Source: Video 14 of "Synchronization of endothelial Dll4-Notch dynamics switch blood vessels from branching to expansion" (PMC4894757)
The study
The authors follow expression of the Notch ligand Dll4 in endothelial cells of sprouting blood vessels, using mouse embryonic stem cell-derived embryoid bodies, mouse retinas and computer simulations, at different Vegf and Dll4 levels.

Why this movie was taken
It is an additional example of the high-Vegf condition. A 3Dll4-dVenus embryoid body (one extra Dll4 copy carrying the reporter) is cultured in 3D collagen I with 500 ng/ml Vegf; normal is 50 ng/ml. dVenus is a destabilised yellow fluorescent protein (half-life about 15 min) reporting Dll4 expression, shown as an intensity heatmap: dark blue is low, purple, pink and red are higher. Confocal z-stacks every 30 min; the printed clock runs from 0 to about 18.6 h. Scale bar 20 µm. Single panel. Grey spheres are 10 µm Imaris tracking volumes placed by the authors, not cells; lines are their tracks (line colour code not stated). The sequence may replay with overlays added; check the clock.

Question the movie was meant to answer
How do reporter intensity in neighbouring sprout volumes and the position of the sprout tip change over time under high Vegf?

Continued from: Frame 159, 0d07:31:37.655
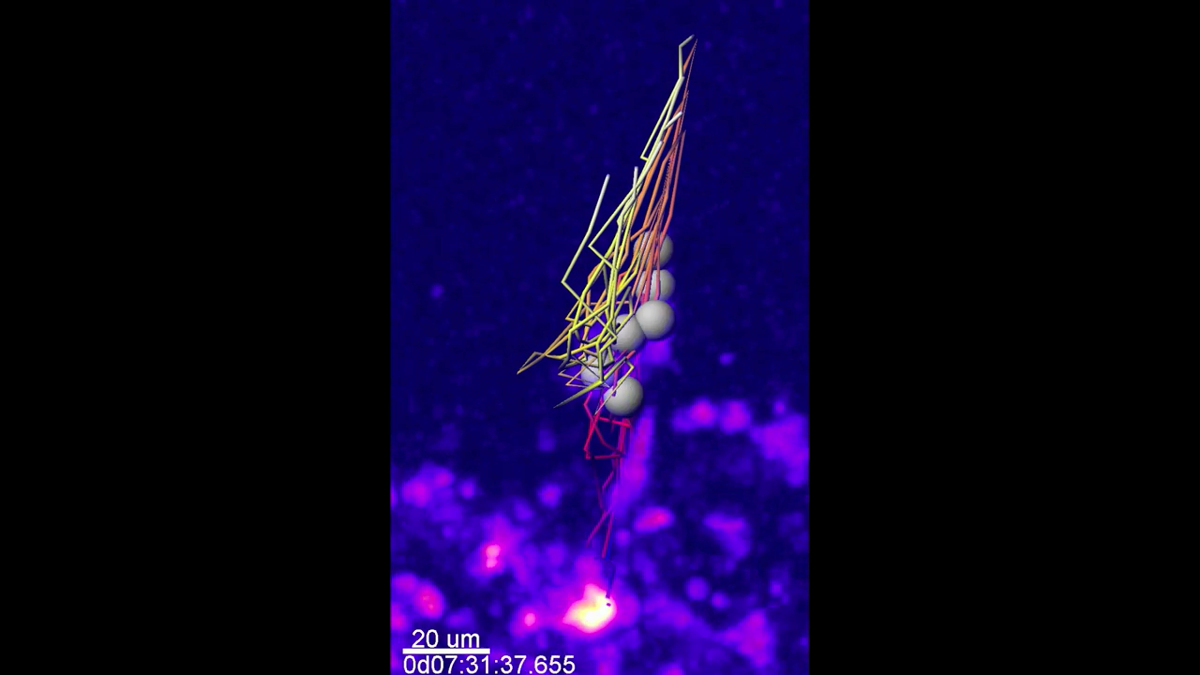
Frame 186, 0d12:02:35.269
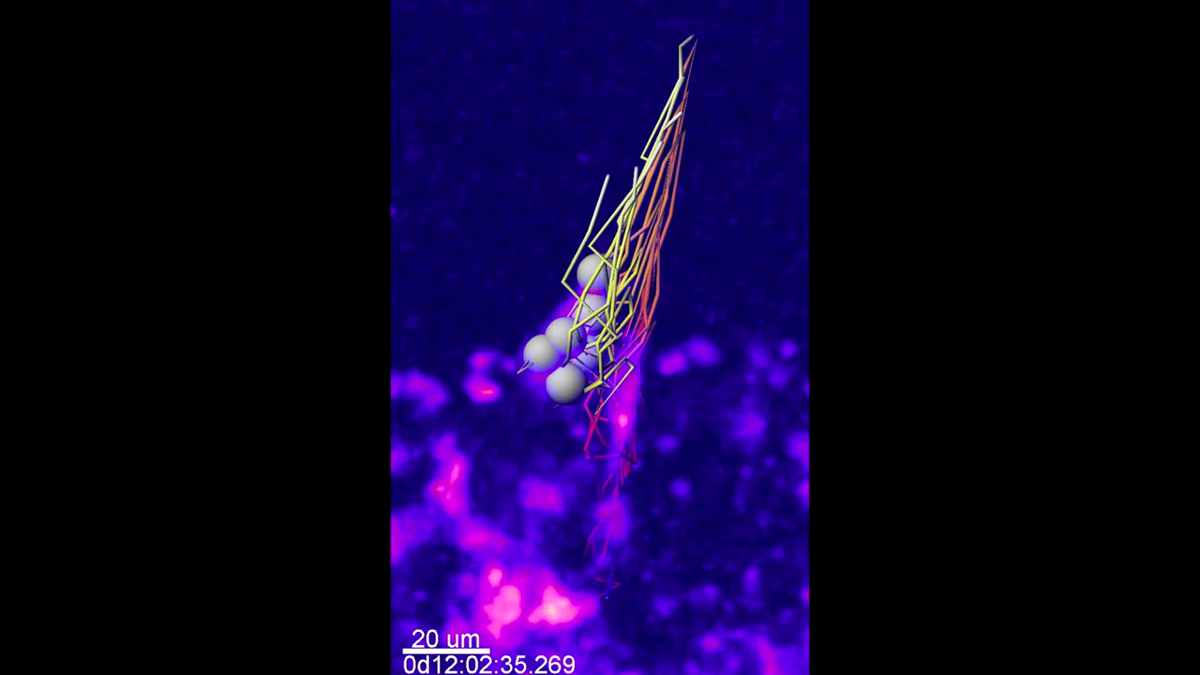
The sprout front goes through a full cycle of extension and recoil. The front volume advances about 60 µm from 8 h to its furthest reach at 10 h, the rear volume about 50 µm, and the string of volumes stretches to 40 to 47 µm. The front's last 26 µm came within half an hour while the cell body stood still, so the leading volumes there mark a long process rather than the body. The front slips about 8 µm by 10.5 h, loses nearly 30 µm in the next half hour, and by 12 h lies close to its 8 h position, with the group about 28 µm long. Such a fast recoil fits a long protrusion losing its hold on collagen while actomyosin pulls it in, although a process too thin to show dVenus would look the same. The loss far exceeds the body's own 20 µm retreat because the volumes include the protrusion.

At 11 h one volume lies on the second arm; by 12 h they cluster on the wedge there, leaving the slim dVenus-strong body untracked. Because the volumes follow whatever leads, this cannot decide whether the original front cell shifted onto that arm or a newcomer took the lead.

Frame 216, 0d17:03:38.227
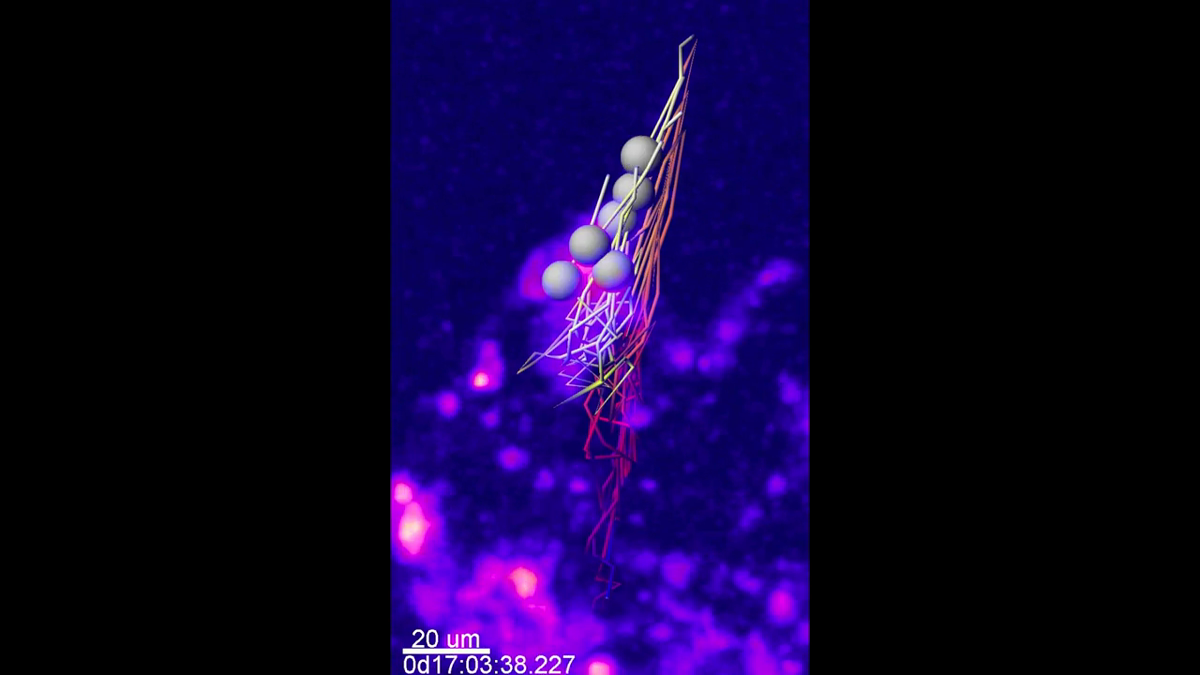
The tracked front group stalls for about three hours, then advances as the followers close in behind it. Its front volume loses about 12 µm by 13 h as a side volume reaches toward the bright focus. The front regains this by 13.5 h as that arm withdraws, leaving a faint strand that fits a retraction fibre, and reaches about 101 µm along the view's axis at 14 h. It then falls back some 14 µm by 15 h and recovers by 16 h, but a fine protrusion keeps about the same reach throughout, so the body spreads and gathers while its tip holds. From 15 to 17 h the front volume gains roughly 35 µm and the rear about 30 µm, so most of the group moves rather than just one protrusion.

At 16 h all six volumes lie ahead of the plump body and slim rod. At 15 h the rearmost volume sat on the rounded body behind the front, and by 15.5 h the volumes had left it. Because they are placed back from the tip, this does not show whether that body slid back or a recruit arrived from the margin. The gain to 16 h only recovers lost ground; the step that breaks new ground falls in the same half hour as likely contact with the broad follower, so which came first is unresolved. The followers' strong dVenus lay outside the volumes, so the tracked set would miss that front-rear Dll4 difference.

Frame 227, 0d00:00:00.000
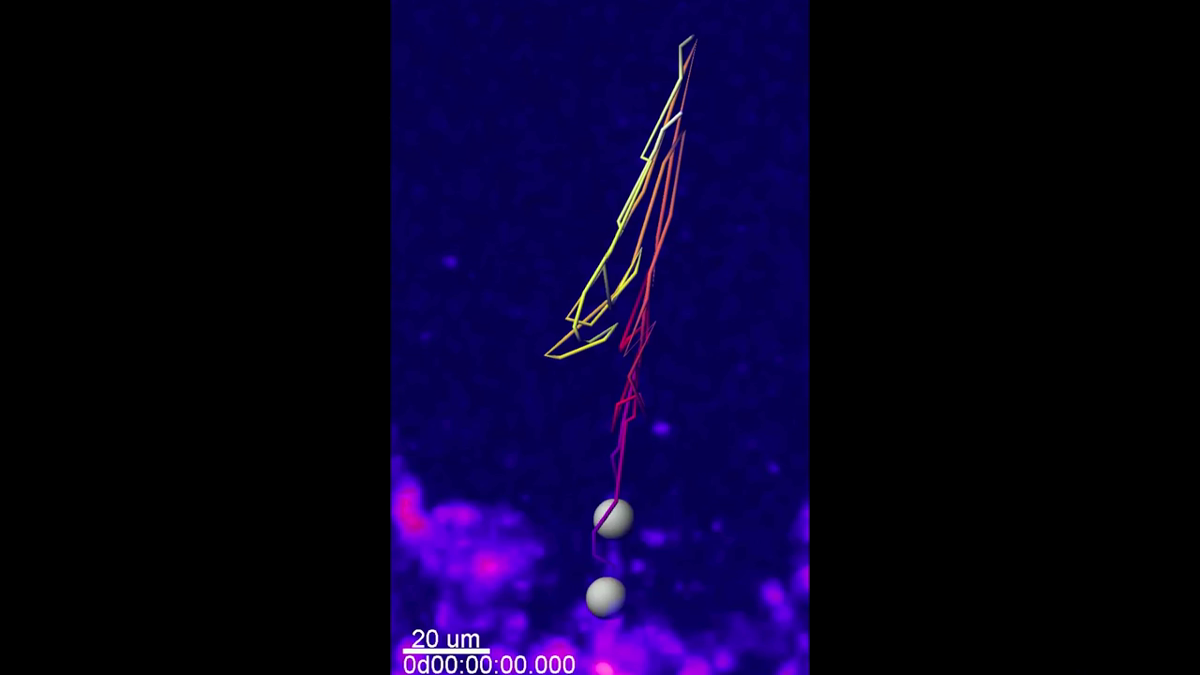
The tracked group finishes with the inchworm-like cycle seen before: its front extends, then its rear catches up. The front volume gains about 20 µm from 17 to 17.5 h as the fine protrusion thickens, then only some 11 µm over the next hour. The rear volume surges again after 18 h, so the group stretches to roughly 44 µm and then shortens to about 38 µm. This fits protrusion into collagen followed by actomyosin pulling the rear forward, although slowing near the edge of the view could mean the outermost tip was lost.

At 18.5 h most volumes lie on one spindle, with the rear one beside or over the other. The second spindle's leading protrusion is therefore untracked, and the tracked front represents only one of two apparent leaders. The strong dVenus behind the volumes at 17.5 and 18 h is also largely missed.

The clock has reset again. Two volumes remain, about 18 µm apart, and their tracks seem to end on the same spindle, so this pair probably compares two positions within the sprout's leading end rather than the two spindles.

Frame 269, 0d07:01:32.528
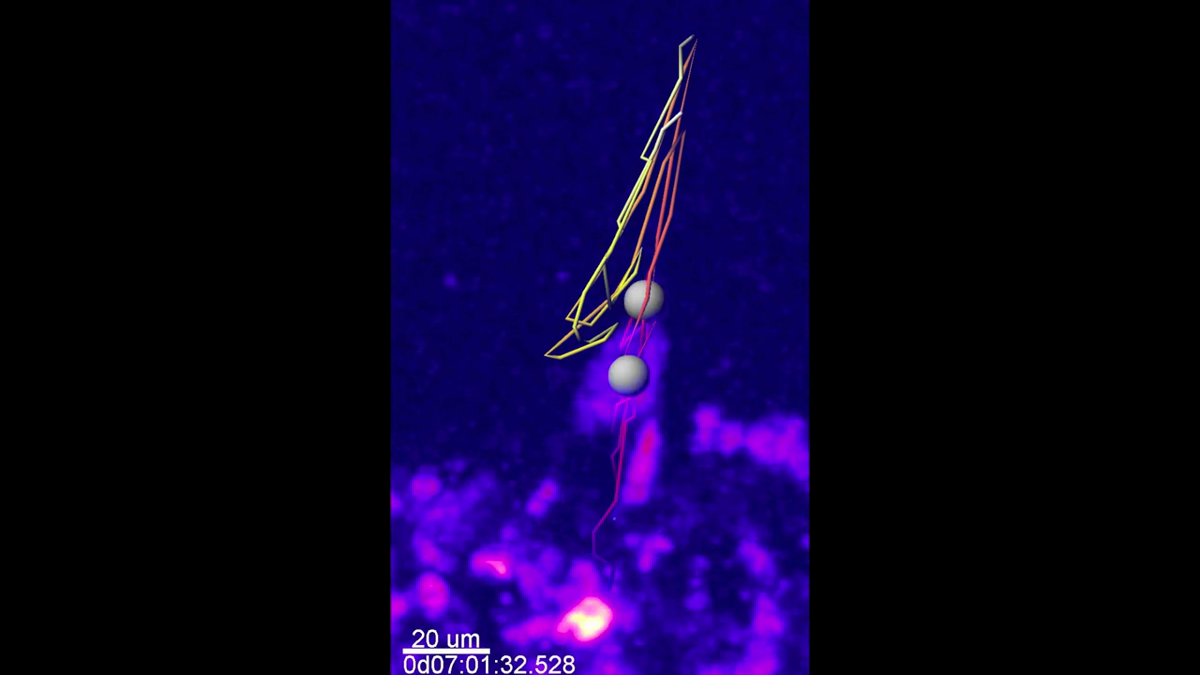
The sprout front makes one long push, recoils, and regroups before extending again. The two volumes each move about 50 µm into the collagen by 7 h. They progress by about 8 µm per hour at first, surge roughly 40 µm between 2 and 4 h, fall back 15 to 18 µm by 4.5 h as the fine tip withdraws and the body broadens, then change little until about 6 h. At 6.5 h they slip and close to about 13 µm apart, having been 15 to 20 µm apart before; a faint protrusion already reaches beyond them, so this dip probably reflects a process too weak to follow rather than retreat.

At 3.5 h both volumes lie on the forward half of the rod. At 6 h both lie on the arm that rose from the base, not on the weaker first body, so the pair may have passed from one cell to another. By 7 h the front one marks the faint leading protrusion and the rear one the broad body behind it, while the slim, dVenus-stronger body trails outside both. The pair may therefore often sample two parts of one cell, and similar reporter levels in it would say little about whether high Vegf overrides Notch-mediated inhibition between neighbours.

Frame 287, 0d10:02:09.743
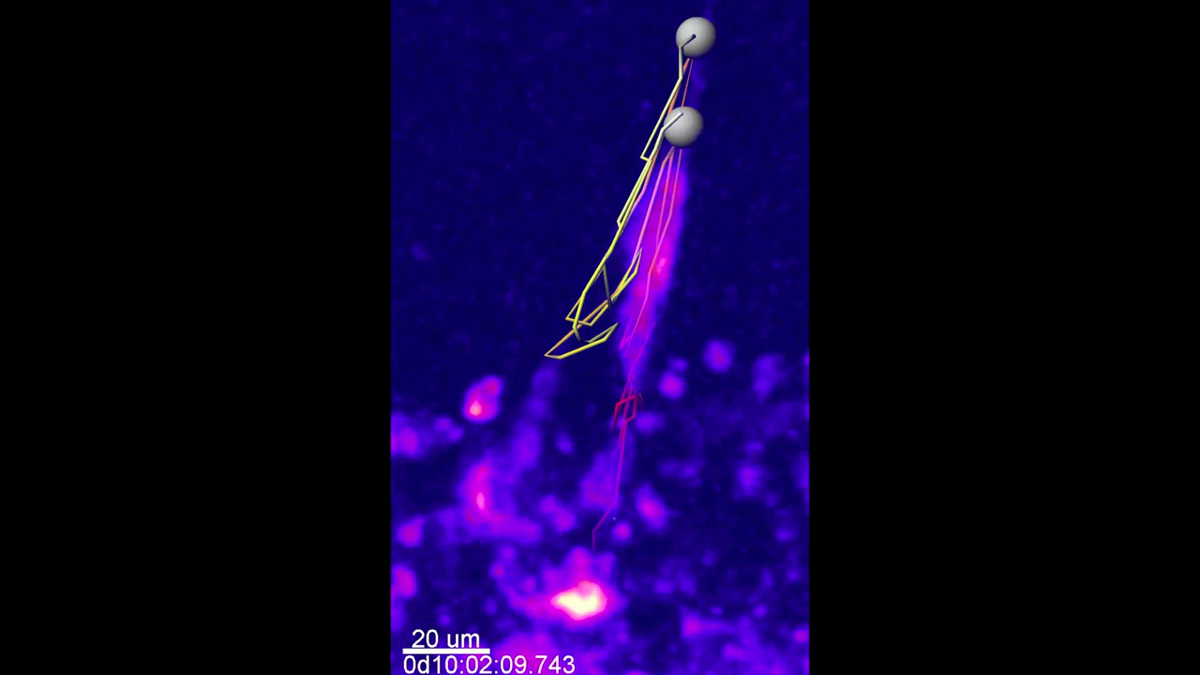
The leading cell makes its longest reach with a slender protrusion while its body stands still. The body front moves forward about 20 µm from 8.5 to 9.5 h but not in the next half hour, when the tracked pair jumps 20 to 26 µm. A very faint process already extended toward the edge of the view at 9.5 h and is stronger by 10 h, so the jump mostly shows the pair moving out onto a process that was filling with cytoplasm or reporter. The pair's 8 to 10 µm dip at 8 h is likewise absent from the fine protrusion. Its spacing stays at 15 to 18 µm and reaches only about 21 µm, consistent with both volumes marking one protrusion.

By 10 h both volumes lie on the tapering leading end, with the spindle's strongest dVenus some 30 µm behind the rear one. Weak signal in this pair may therefore reflect little cytoplasm rather than low Dll4, and it cannot compare tip with follower. The untracked follower, dim at 8 h, is strong and joined to the margin at 8.5 h, then moves up and merges with the spindle. That fits either renewed expression or a recruit.

The bright isolated focus seems to leave the margin between 8.5 and 9 h, favouring a motile cell over debris.

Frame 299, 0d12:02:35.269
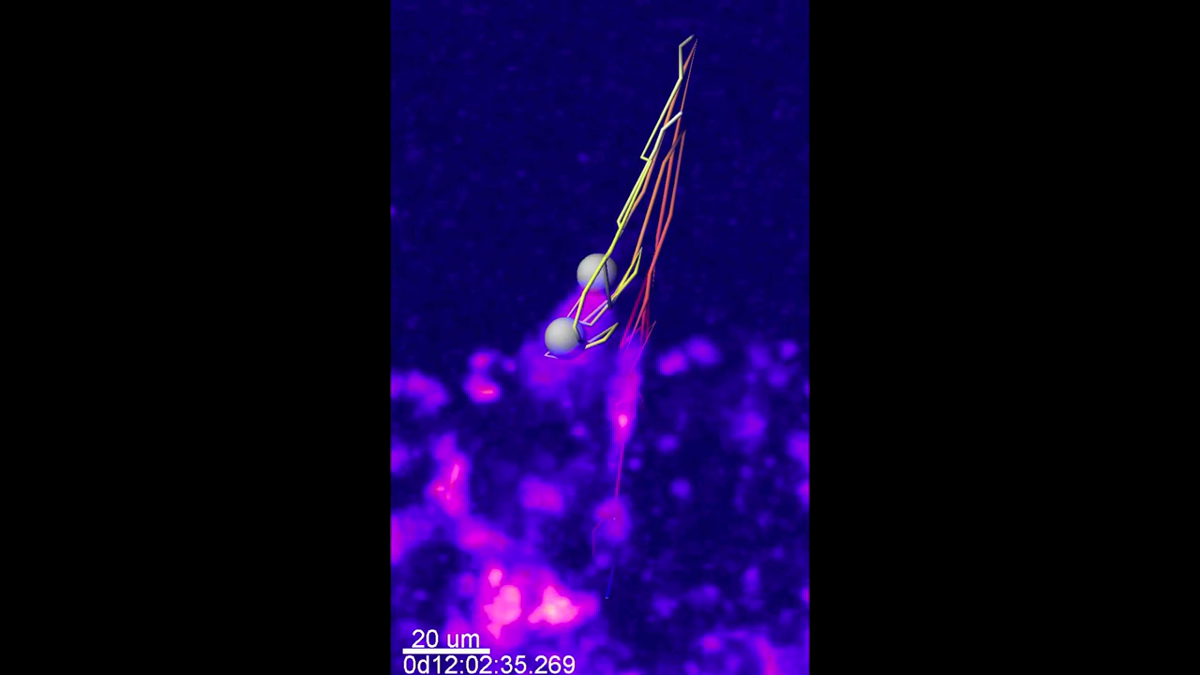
The front of the sprout collapses, which fits a protrusion losing grip on collagen while actomyosin pulls it in. Both tracked points fall back 55 to 60 µm, staying 17 to 22 µm apart: about 8 µm by 10.5 h, 25 to 30 µm more by 11 h, little by 11.5 h, and about 16 µm by 12 h. The cell body retreats more evenly, some 20 µm in all, and at 11 h a very faint process still reaches roughly 10 to 15 µm beyond the front volume. The sharpest step therefore partly reflects the process becoming too thin or too poor in dVenus to follow. Adhesions failing in turn could give such steps, but the movie does not show it.

The second process clears from its margin base as the second arm appears, leaving only a short remnant at 11 h. That favours a newcomer moving up into the arm; the volumes may then pass from one cell to another as they follow the leading position.

By 12 h both volumes lie on the wedge, with dVenus strong between them. The slim body's growing dVenus peak stays untracked, so this pair cannot compare Dll4 between the two apparent cells.

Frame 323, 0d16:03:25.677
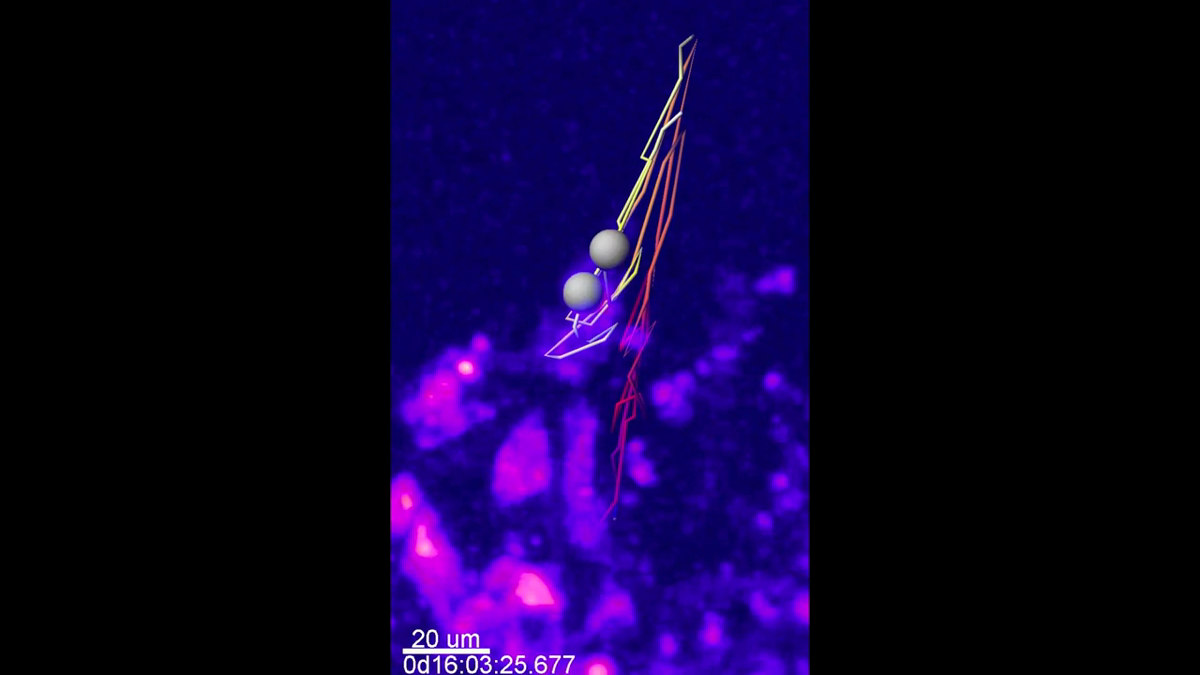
The sprout front alternates between bunching up and stretching out, so four hours of movement gain little ground. The tracked pair falls from 17 to about 10 µm apart by 12.5 h as the front pulls back and spreads sideways, stretches to 18 µm by 14 h with the new protrusion, then closes to 10 µm by 15 h. A fine process still reaches about as far at 15 h as at 14 h, so this last closure reflects the body spreading and dimming more than the tip letting go. Both volumes then advance 11 to 13 µm by 16 h, yet net gain is only about 5 µm at the front and 11 µm at the rear. This fits protrusions that rarely hold well enough to draw the body forward, with contraction shortening it.

dVenus between the pair is strong at 14 h and much weaker by 16 h, probably a shared fall in Dll4. The pair's sideways shift between 13 and 14 h makes continuous tracking of one cell uncertain.

The stronger plump follower lies some 40 µm behind the pair. The rounded body at 15 h was also outside it, so tracking does not settle whether that body slid back or a recruit arrived.

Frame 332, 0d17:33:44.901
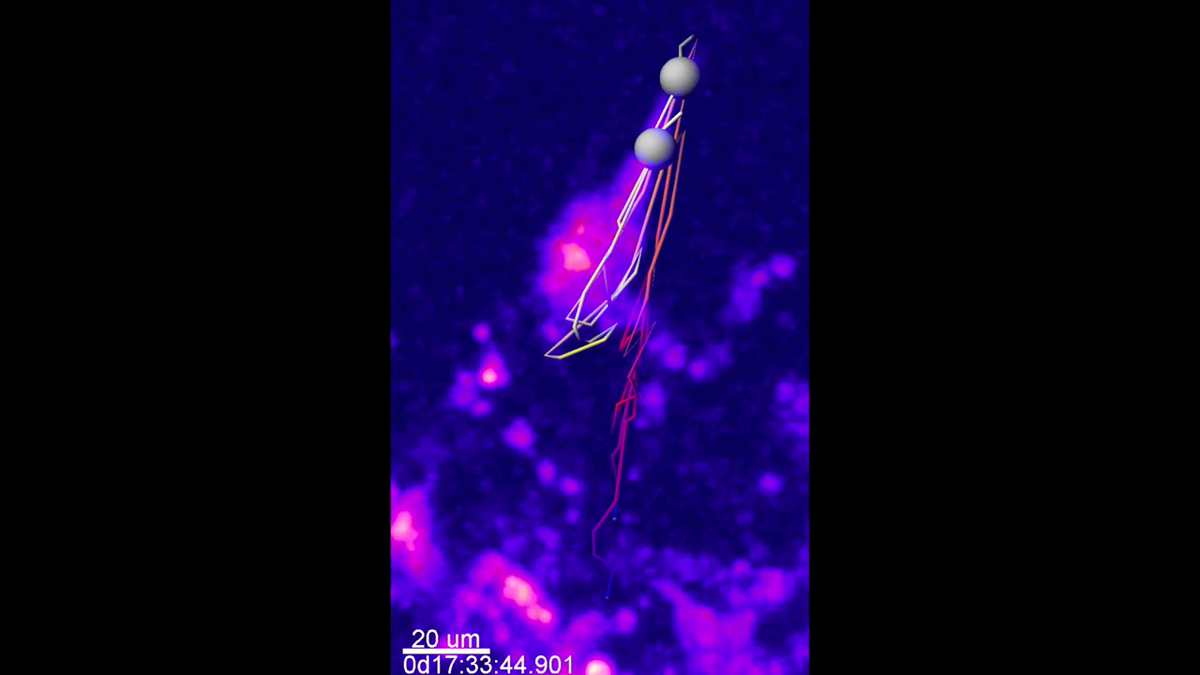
The sprout front extends steadily into the collagen, and its body follows in two steps with followers joining between them. The tracked pair gains about 17 to 23 µm by 16.5 h, almost stops until 17 h, then gains another 19 to 20 µm. During that pause the fine protrusion ahead lengthens by roughly 15 µm; it then thickens with dVenus-positive cytoplasm as the pair moves out onto it, while its far end gains little more. The pair stretches from about 12 to 17 µm apart in the first step and afterward changes little.

By 16.5 h one broad follower touches the front's rear, where the plump body and slim rod had been separate; they may have merged in view, or one may have moved into the front. The side body joins during the pause. Added cells could supply push or anchorage for the second step, but the first came before the side body arrived.

By 17.5 h both volumes mark the slim protrusion, about 31 µm ahead of the dVenus peak, which moved only some 5 µm in the last half hour. dVenus near the front's former position was already strong at 16.5 h, before the side body joined, so that body alone cannot explain the rise.

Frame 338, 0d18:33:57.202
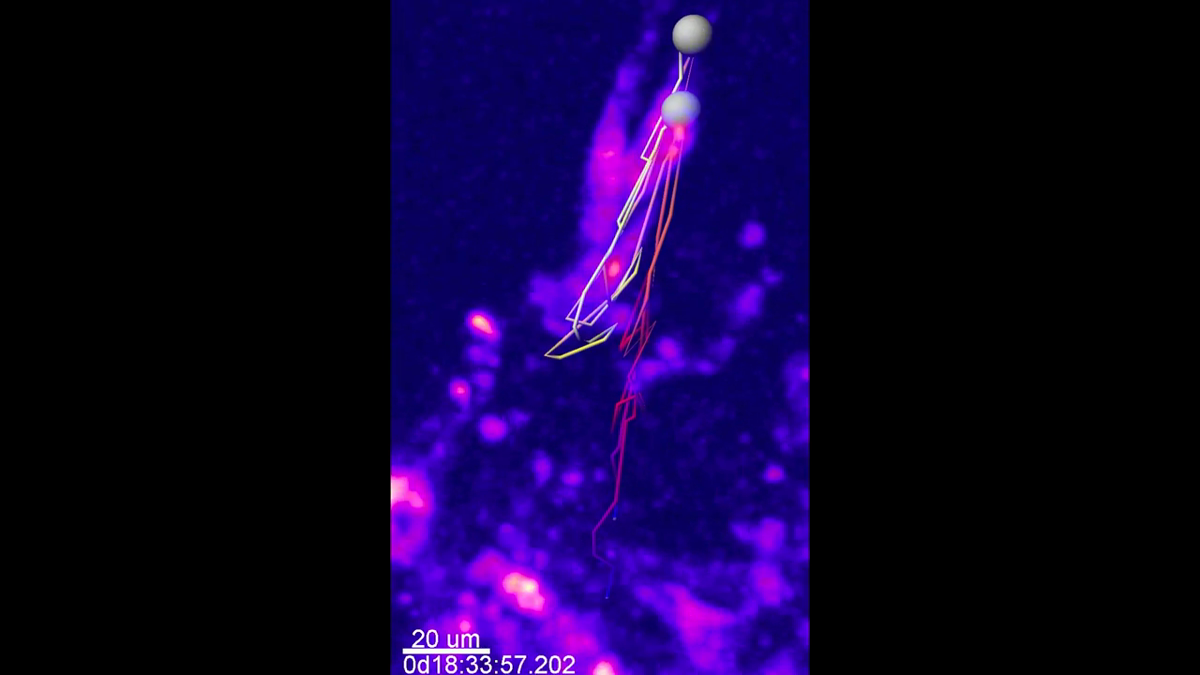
The sprout spreads out as its two leaders separate and move ahead of the trailing body. The tracked pair gains only 10 to 11 µm over the hour, far less than its previous step. Its front goes first, then its rear slides forward and sideways as the spindles part, briefly widening their spacing from about 17 to 20 µm. This fits protrusion followed by contraction within one leader. A weak trailing body stays near the mass's former rear, so the catch-up applies to the tracked cell, not the whole group.

The mass's strongest dVenus peak fades by 18 h. By 18.5 h a compact peak lies just behind the rear volume, suggesting that a Dll4-expressing cell body has followed the protrusion, or that expression rose there. The two spindles have similar average dVenus, but the tracked one has the stronger local peak. Both still express the reporter, consistent with incomplete tip selection, although the pair samples only one of them.

